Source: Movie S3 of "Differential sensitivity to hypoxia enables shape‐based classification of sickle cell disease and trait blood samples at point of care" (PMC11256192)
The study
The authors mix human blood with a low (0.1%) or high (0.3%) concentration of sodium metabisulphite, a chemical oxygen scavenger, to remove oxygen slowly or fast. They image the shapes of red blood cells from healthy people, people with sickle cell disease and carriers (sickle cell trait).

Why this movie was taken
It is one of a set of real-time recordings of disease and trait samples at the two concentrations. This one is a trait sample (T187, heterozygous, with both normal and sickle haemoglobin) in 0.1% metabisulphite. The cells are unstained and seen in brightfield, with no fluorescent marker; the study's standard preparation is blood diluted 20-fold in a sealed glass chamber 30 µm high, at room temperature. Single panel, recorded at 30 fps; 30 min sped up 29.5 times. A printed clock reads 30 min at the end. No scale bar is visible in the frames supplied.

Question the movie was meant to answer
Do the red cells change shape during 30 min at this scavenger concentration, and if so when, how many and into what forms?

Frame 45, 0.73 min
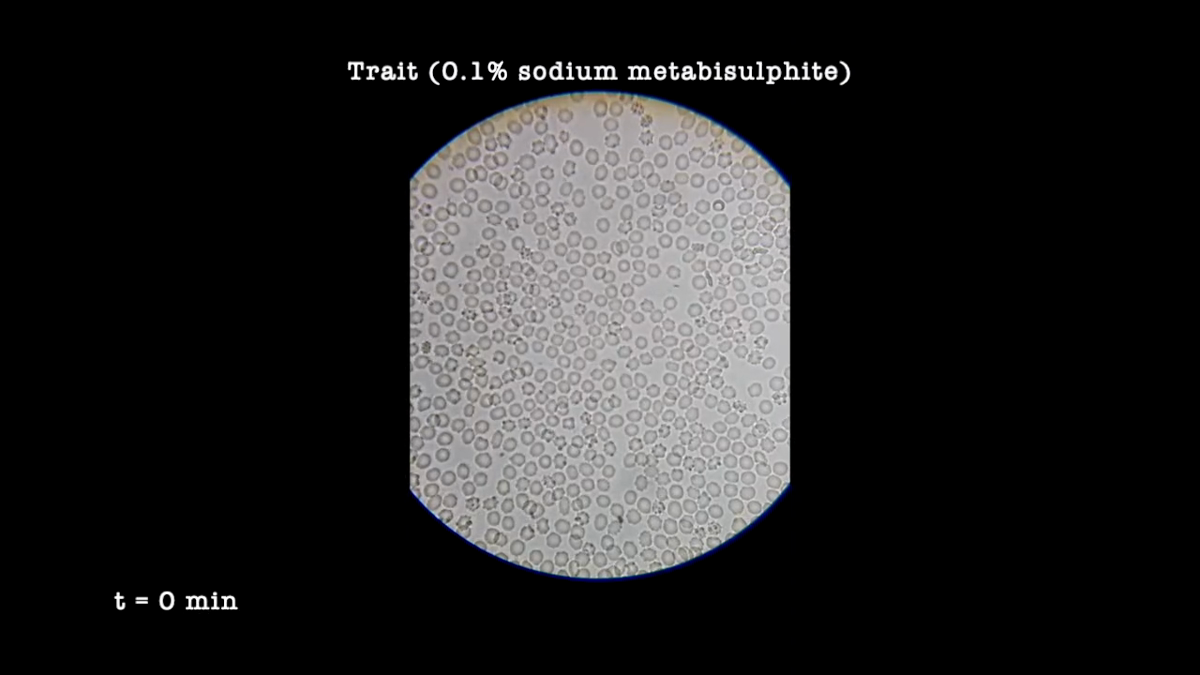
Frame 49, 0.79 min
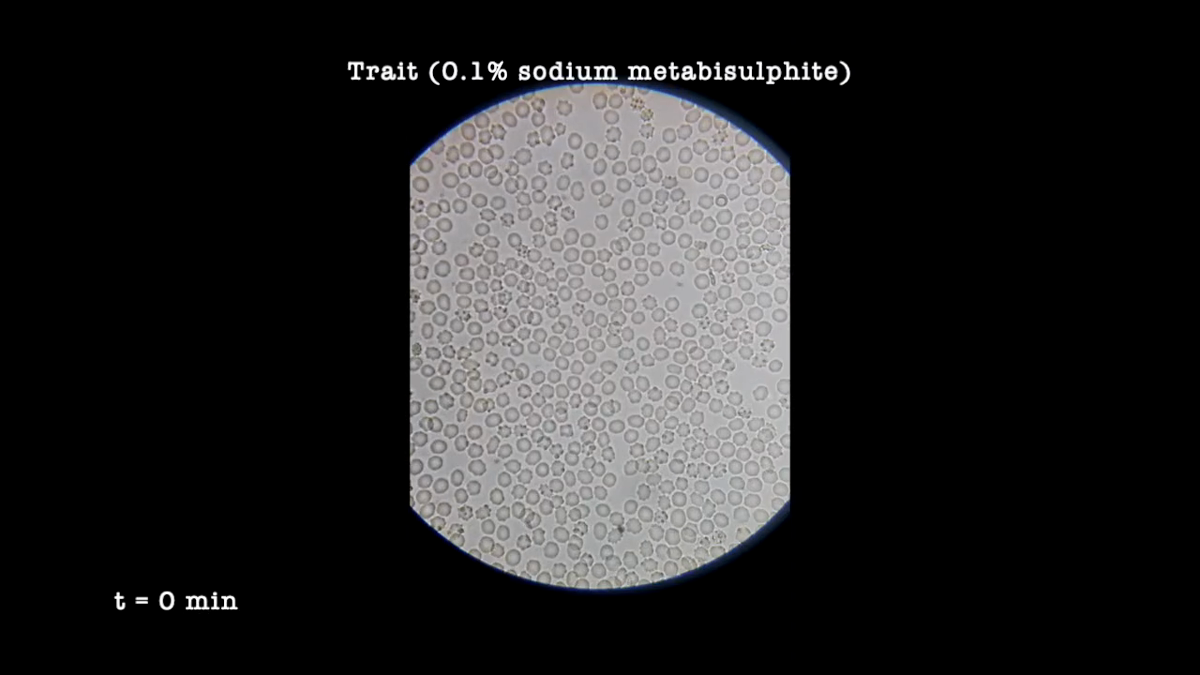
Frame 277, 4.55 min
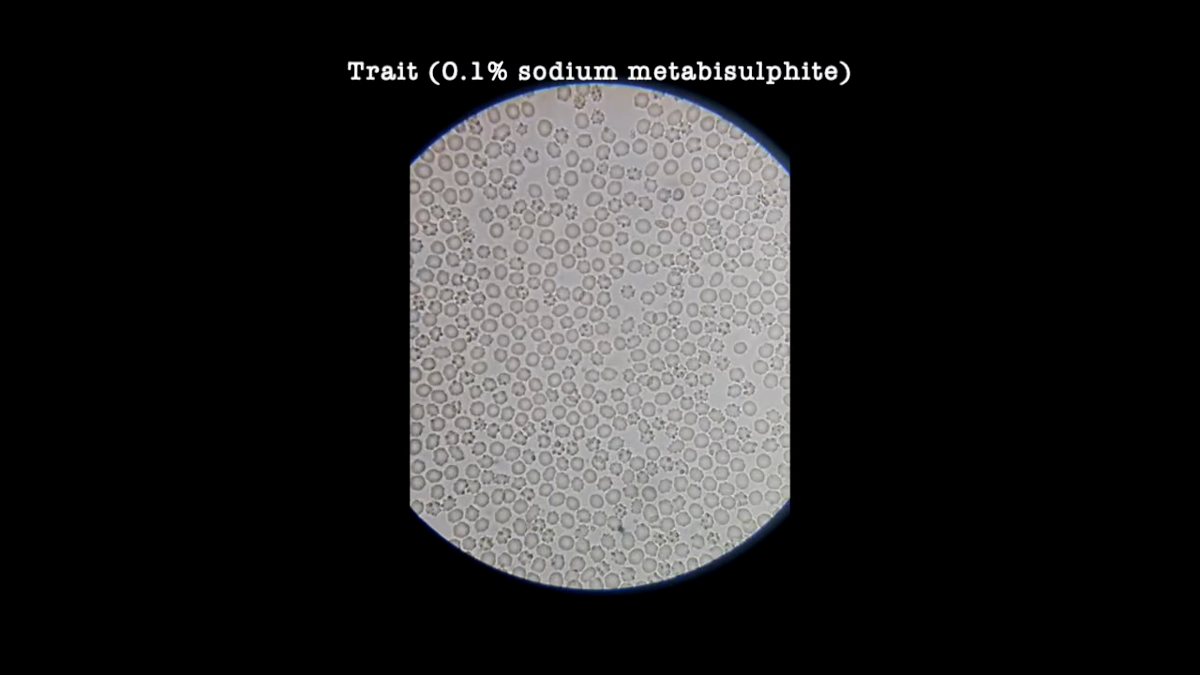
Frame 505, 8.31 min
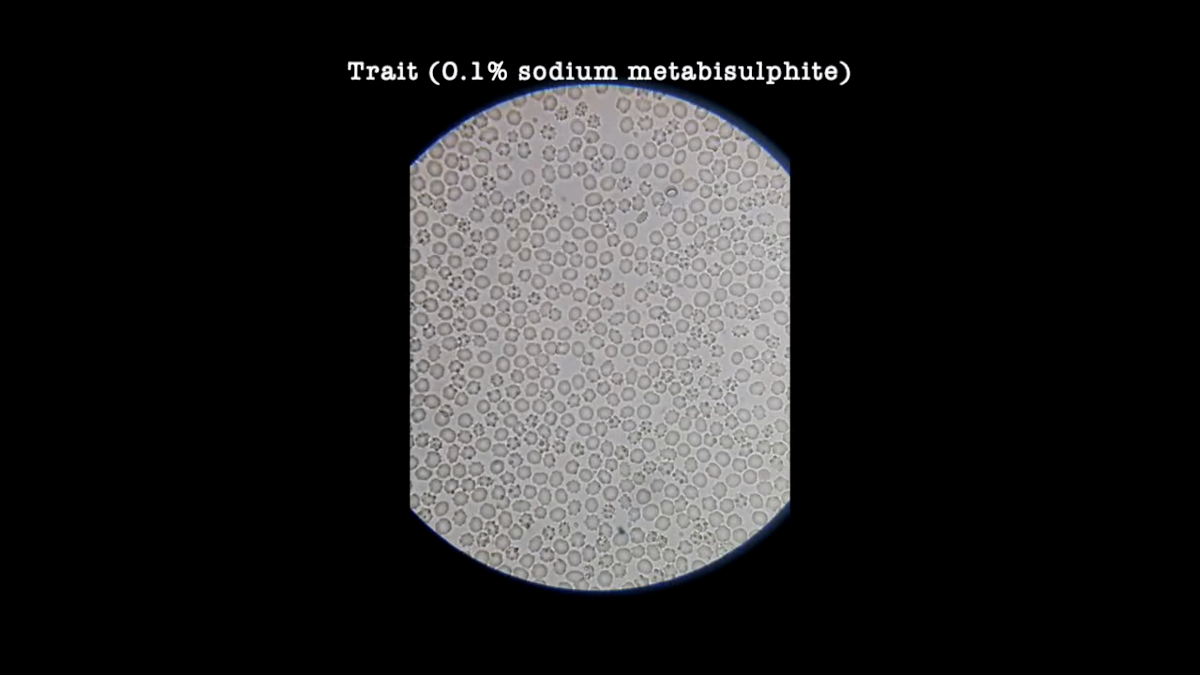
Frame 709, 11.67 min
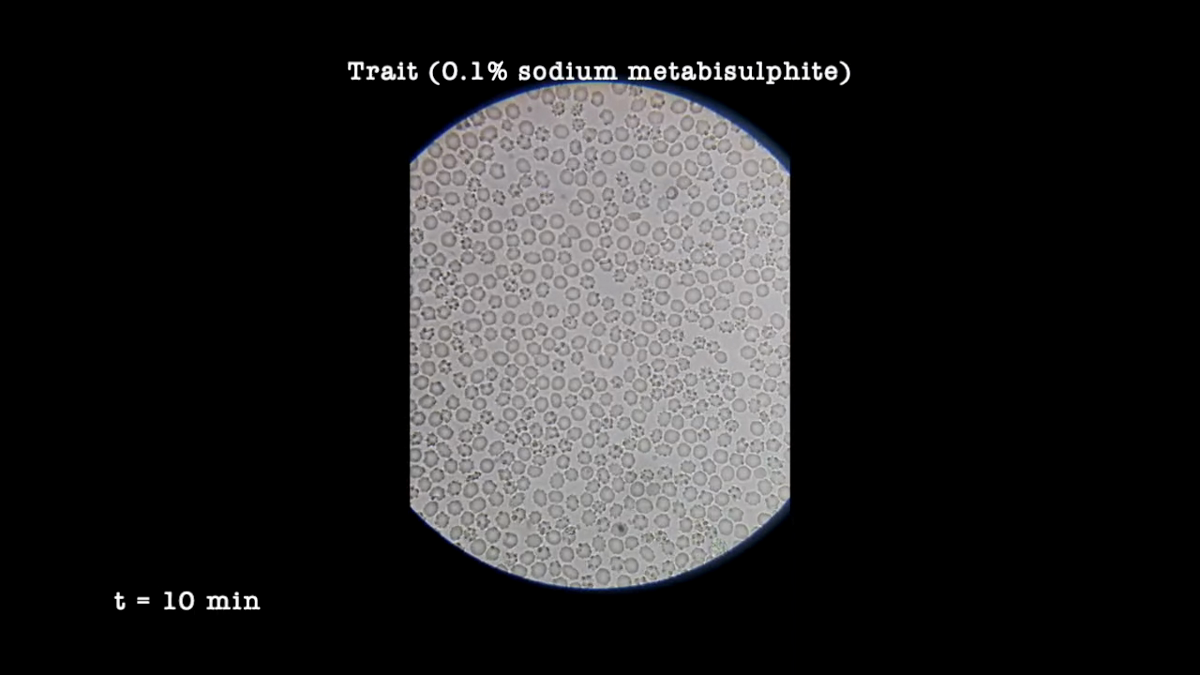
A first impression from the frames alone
Progressive crenation of most cells outpaces sickling, while adjacent cells stay smooth. Spiculated cells rise gradually from a minority to about two-thirds by 30 min, and individual discs can be followed through scalloped rims to short spicules. Neighbours in equal focus remain smooth, so a uniform medium effect needs a difference in susceptibility between cells, for example in age, hydration, ATP or membrane lipid. Glass, alkalinity, storage and scavenger exposure can all be considered; this movie lacks a scavenger-free control. The background asks about shape change but does not mention this commoner one, which could confuse an automated shape test.

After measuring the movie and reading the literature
Carrier red cells slowly turn spiky, not sickled
In one recording of blood from a sickle cell carrier mixed with a low dose of an oxygen-removing chemical, the share of sampled red cells with spiky outlines rose from 7 of 39 to 27 of 38 in 30 minutes, while some neighbouring cells stayed smooth; the cause was not tested.

First, what could not be done: no movie shows this blood without scavenger, at matched pH, on coated glass, or from a healthy donor, so the cause is untested.

What is seen, in one movie of one carrier, is clear. In randomly drawn, order-shuffled cells the spiculated count rose from 7 of 39 at 0.8 min to 16 of 39 at 15.6 min and 27 of 38 at 30 min. By label the first 8 min are nearly flat, 18 to 25%. An automatic spot score rose steadily from 14 to 67%; it also passes about half of scalloped cells. Focus does not explain it: smooth cells keep their score, though few were labelled late, and the lowest tenth of the population stays flat while the top tenth climbs. Of 42 tracked smooth starters 22 became spiky at scattered times and 18 did not; 0 of 76 tracks clearly reverted. Those 76 are a selected minority.

The same donor's 0.3% movie gave 7/25, 10/23 and 13/24 spiculated in under 7 min, before sickling took over. The fold rise in score was close to that at 0.1%, the field was sparser, and its burned-in title says 0.1%, so I claim no dose effect. The two disease movies cannot test it.

Ordinary echinocyte formation is the likeliest reading. The mixture is acidic, pH about 6, so alkalinity of the bulk medium is wrong. Acid and hypoxia each made echinocytes in other studies; low albumin, glass, storage and sulphite may add. Against a simple medium effect, the paper's three counted trait samples at 0.1% had only about 2-12% crenated. Unequal susceptibility is a fair inference but not shown: spikiness is spatially clustered and graded across the field, and starting size did not predict outcome.

The paper knows crenation as an artefact, limits it by diluent and chamber height, discards chips crenated at once, circles examples in healthy and trait blood, and plots the endpoint. What I read gives no time course. Fig. 5 and the raw fields in Fig. S3 were not viewed. The authors chose roundness, which is less sensitive to outline detail, and do not use the videos for diagnosis; I did not test roundness here.

Verdict: real and quantitative, mechanism probably ordinary and unresolved. What is left is a caution that one trait sample in this preparation ended far more crenated than the published counts.

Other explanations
1. Focus or sharpening artefact: against, smooth-cell score and 10th percentile flat while the 90th rises, tracked cells diverge. About 3%.
2. Deoxygenation itself, as leading component within the echinocyte class: for, oxygen falls over the same period (tau 12.2 min at 0.1%, 6.1 at 0.3%) and hypoxic normal cells form echinocytes at 120 min, 37 C. Dose test is weak: auto score rose 16 to 31% at 0.1% and 21 to 47% at 0.3% by 7.2 min, about 1.9-fold and 2.2-fold, and fell back to 39% at 8.0 min in the latter. pH and sulphite change with dose too, and the 0.3% field was sparser (about 300 vs 500 detections) and spikier at the start. About 25%.
3. Early HbS polymerisation (granular-type cells): for, the paper scores about 16% granular in trait at 0.1%. Against, regular short rim bumps on round cells, as in the crenated healthy cells circled in Fig. 3b, and present at 0.8 min. Not excluded without reoxygenation. About 12%.
4. Evaporation or hypertonicity through the seal: untested, 5%.
5. Alkaline medium: bulk pH is acidic; a local glass or albumin-loss effect remains possible and falls within the leading class.

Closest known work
Nearest opened: PMC11256192 (source), which reports crenation as an endpoint artefact of a few per cent; left as new are only the time course, the single-cell divergence and the high final share in this one sample. PMC11545479 (opened): acid or alkaline PBS makes echinocytes, eightfold at pH 6.4 in 30 min at 25 C, 42% after 7 h; differs in no SMBS, AFM of dried monolayers, no tracking. PMC11066195 (opened): hypoxia makes echinocytes in normal cells (120 min, 37 C); differs in no SMBS, endpoint only. Not opened, abstracts only: PMC12651043 (albumin washing reverses drug-induced echinocytes), PMC13081915 (classifier with a separate echinocyte class).

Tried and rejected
First segmentation failed on the black surround; the second missed crenated and pale cells and would have biased the count; replaced by blob detection and labelled random crops. First bulk run did not finish. Tracking breaks often (76 full tracks of 8428 fragments), so the tracked cells are a selected set. Size as a predictor: no difference. Dose dependence: suggestive only, fold rise nearly equal. The automatic score is not comparable in disease movies or in S4 after about 8 min, where sickling and exposure or focus change. Searches on metabisulphite echinocytosis and single-cell echinocyte timing found no direct match; the search covers open papers' titles and abstracts only.

